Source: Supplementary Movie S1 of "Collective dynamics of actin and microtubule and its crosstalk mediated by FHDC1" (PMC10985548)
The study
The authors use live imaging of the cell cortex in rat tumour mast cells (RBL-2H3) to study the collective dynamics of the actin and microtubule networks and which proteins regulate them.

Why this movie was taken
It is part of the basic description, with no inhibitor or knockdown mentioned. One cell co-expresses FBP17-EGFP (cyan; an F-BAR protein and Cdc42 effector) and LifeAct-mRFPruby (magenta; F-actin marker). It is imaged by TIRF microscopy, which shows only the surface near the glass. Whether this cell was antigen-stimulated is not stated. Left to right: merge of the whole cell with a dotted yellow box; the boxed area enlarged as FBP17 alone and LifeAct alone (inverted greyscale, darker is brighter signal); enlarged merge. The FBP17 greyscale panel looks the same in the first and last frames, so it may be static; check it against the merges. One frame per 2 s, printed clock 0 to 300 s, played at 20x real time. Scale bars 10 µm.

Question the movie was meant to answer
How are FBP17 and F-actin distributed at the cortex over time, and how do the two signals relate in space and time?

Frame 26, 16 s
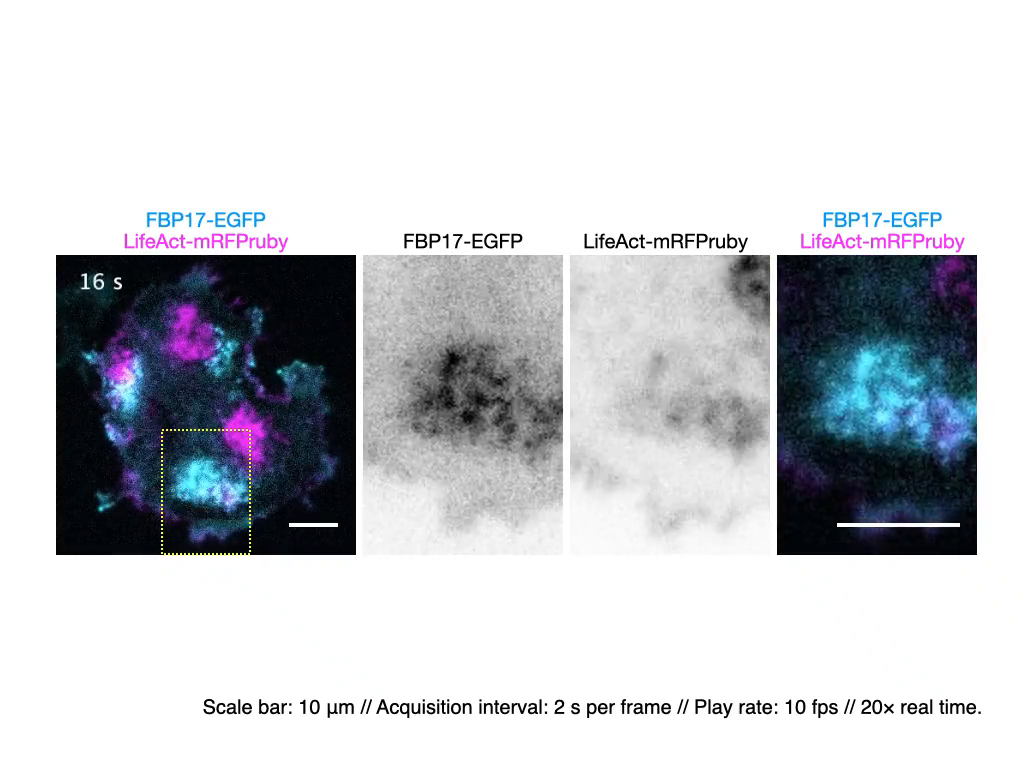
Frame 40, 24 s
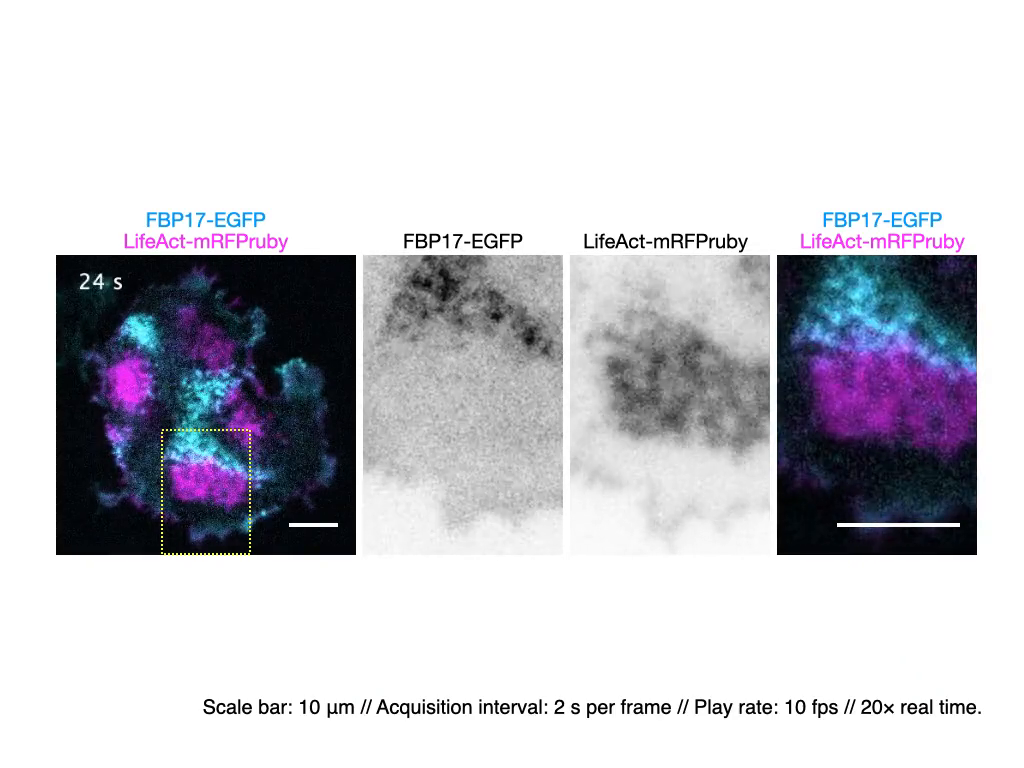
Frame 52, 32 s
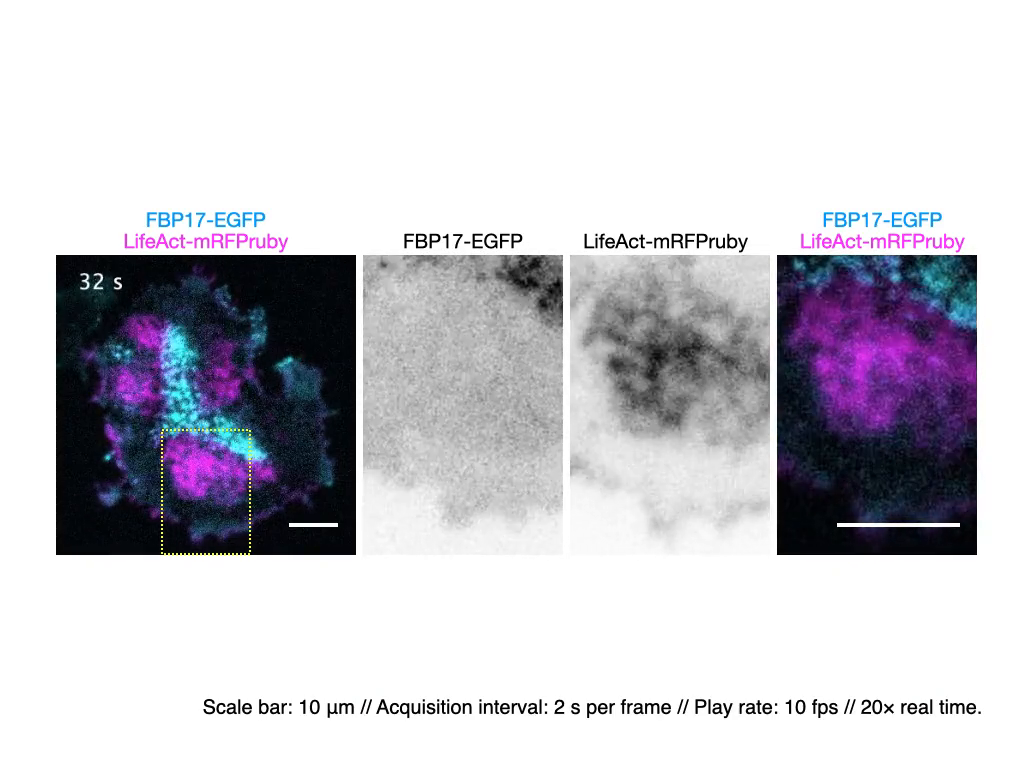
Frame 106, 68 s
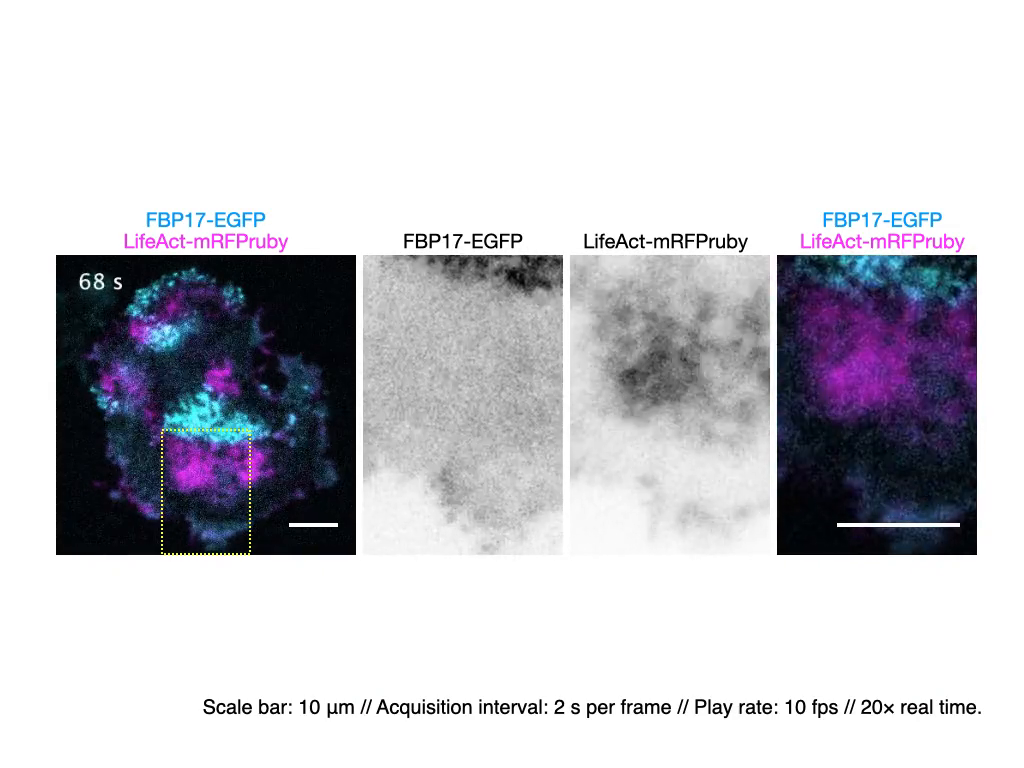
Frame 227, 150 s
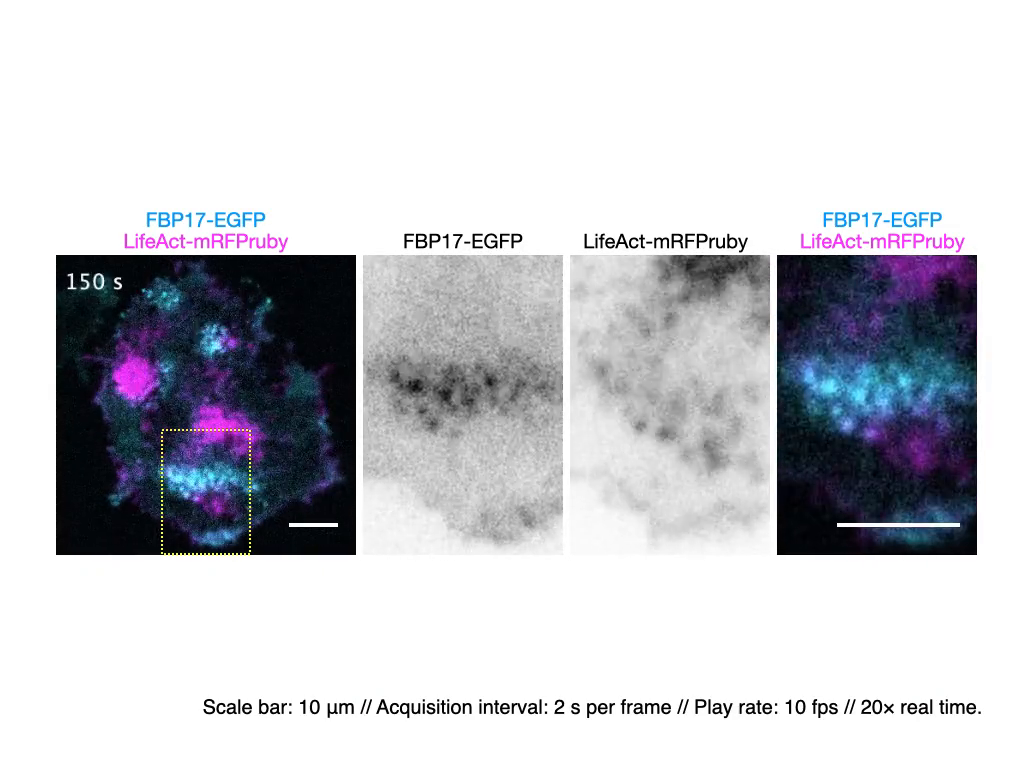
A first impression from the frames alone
Every fourth boxed wave fails to reach the centre: a 4:3 pattern resembling Wenckebach conduction block. Seen in frames: the box fires at about 18, 54, 86, 124, 152, 184, 220, 254 and 288 s. The sampled frames show broad central FBP17 zones only at about 24-32, 76, 120, 162-168, 206, 248-252 and 292-300 s. That is seven central events, roughly 44 s apart, against nine boxed firings roughly 34 s apart. Boxed waves 4 and 8 are the ones without a central partner. Each fires when the centre is already FBP17-rich, with an F-actin band between them (120 and 252 s, strikingly similar layouts 132 s apart), and each disappears near the inner edge of the box with F-actin beyond it (136-146 s and 258-266 s). The delay from mid-box to centre lengthens within each group, roughly 12, 22 and 34 s and then a drop, then roughly 12, 22 and 28 s and then a drop, before resetting to about 12 s. Established knowledge: in cardiac tissue, lengthening delay followed by a dropped beat marks a fast region driving a slower-recovering one. Inference: the centre may have a longer refractory period than the box, so it conducts three of four waves. Two uncoupled oscillators of different period would give the same drift, and the upper-cell fronts that reach the centre independently make this a serious alternative. The notes record out-of-phase cycling and annihilation but not this pattern. Only two dropped waves are seen, and central times are read from frames about 8 s apart.

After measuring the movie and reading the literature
Centre skips waves; conduction block not shown
In one mast cell, a patch of the underside fires nine times while the cell centre fires seven, but at least two of the seven central events sweep in from the opposite side, so the centre is not simply a lagging follower of the patch that drops every fourth wave.

In this single mast cell, waves of the membrane-bending protein FBP17, each followed by F-actin, repeatedly cross the underside. The first reader saw a lower patch fire nine times while the centre fired seven, and likened it to a heart in which lengthening delay ends in a dropped beat.

What would decide that idea, silencing or triggering the patch, cannot be done on a movie, and no second suitable cell was available. The mechanism is therefore untested.

The counting holds. Traces at every 2 s frame give nine mid-box peaks (33.8 ± 2.9 s apart) and seven central ones (44.0 ± 3.3 s), although individual central strips give five to eight. Delays run 8, 20, 34 s, none; 10, 20, 34 s, none; then 2 s. Boxed waves 4 and 8 both die facing F-actin left by a recent central event; wave 4 gets about 5 µm past the box edge first.

The conduction reading needs central events to come from the box. Only three of seven mainly do (events 2, 3 and 6). Two of seven (events 4 and 7) clearly come from above: the centre lights up before the strip between it and the box, and kymographs show a descending front meeting the box wave. Events 1 and 5 are mixed; in event 1 the left side looks box-led. The short delays also beat the box wave's own speed, which would need about 24 s.

Lengthening delay is weak evidence in itself. Two regions with steady periods of 34 and 44 s drift apart by about 10 s per wave until one is skipped. Simulated independent oscillators gave two skips four waves apart in 37% of runs, nearly always with lengthening delays. Classic dropped-beat behaviour would also make the interval across a drop the longest; here the two such intervals are the shortest.

The best-supported account is several wave sources of different period sharing one cortex, with fronts cancelling where they meet. Measurements against the simplest version are that three events do conduct from the box, and that the centre is slower than both neighbours, so slower local recovery may contribute.

Annihilation of colliding mast cell waves is in print, as are a refractory phase and competition between unequal pacemakers elsewhere. What is left is one cell's example of regions keeping unequal periods for five minutes. The paper's Figure 1 and text use this experiment only to show actin trailing FBP17. Two earlier mast cell papers could not be opened.

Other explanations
1. Locally slower-recovering centre that blocks some waves from either side, no fixed ratio: about 0.20 as the main cause (compatible with the favoured view).
- For: median pixel intervals are 42.6 s in the centre vs 34.1 (mid-box), 30.9 (left) and 36.8 (upper); waves 4 and 8 meet F-actin.
- Against: 1st and 5th percentile central intervals are 24.5 and 31.4 s, so some pixels can re-fire sooner. Recovery was not measured directly.

2. Wenckebach-type 4:3 block of a box-driven centre: about 0.08.
- For: lengthening delays, two drops four waves apart, 3 of 7 central events box-led.
- Against: 2 of 7 events come from above; last delay is 2 s; the two intervals spanning a drop are the shortest (42, 38 s vs 44-48 s), where a classic pause would be the longest. Simulated independent oscillators with the measured periods give two drops four apart in 37% of runs, with delays always lengthening in 36%, so the pattern does not discriminate. With two drops it could not do so anyway.

3. Completely uncoupled oscillators: about 0.05.
- For: near-linear phase drift. Against: continuous fronts from box into centre in events 2, 3 and 6.

4. Focus, display or region-choice artefact: about 0.02.
- Against: FBP17 and LifeAct peak at different times in the same place and the 9 vs about 7 difference survives in most strips. For: central strip counts vary from 5 to 8.

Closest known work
Nearest: PMC5762918 (Wu et al. 2018, cortical protein waves in mast cells; opened, one passage). Same: waves annihilate on head-on collision, otherwise deflect or split. Different / left as new: unequal regional periods, waves skipped by one region and a shifting collision place, none of it in the passage read.

PMC11378572 (Chua et al. 2024, same system; opened by passage). Same: SHIP1 puncta trailing FBP17 define a refractory phase. Different: no region-by-region timing in the passages read.

PMC4289068 (circular dorsal ruffles in fibroblasts; opened by passage). Same: periodic firing, mutual annihilation in 79% of collisions. Different: minutes-long periods, other structure.

PMC7314552 (mitotic waves in frog extract; opened by passage). Same: regions of unequal period compete, the fastest eventually entraining the rest, with long transients. Different: cell-cycle waves over millimetres.

PMC3557052, PMC5826602 (earlier mast cell wave papers): requested, not in the open collection; prior description there cannot be excluded. A Wenckebach/actin search gave only cardiac papers.

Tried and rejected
- Plane fits of direction over the centre: event 6 is uninformative (R2 0.14); event 2 (R2 0.64) and event 1 (R2 0.70) point away from the box overall, but strips show event 2 box-led on the left and event 1 mixed. Not used alone.
- An earlier count of 3 of 7 events from above was narrowed to 2 of 7 because of event 1's left strip.
- The 4:3 ratio as evidence for block: rejected, independent oscillators reproduce it in 37% of runs. Those runs assume Gaussian intervals.
- Response of centre timing to box arrivals: not attempted, six intervals are too few.
- Regional period map in S3: too few cycles. S2 and S4 were seen only as sample frames.

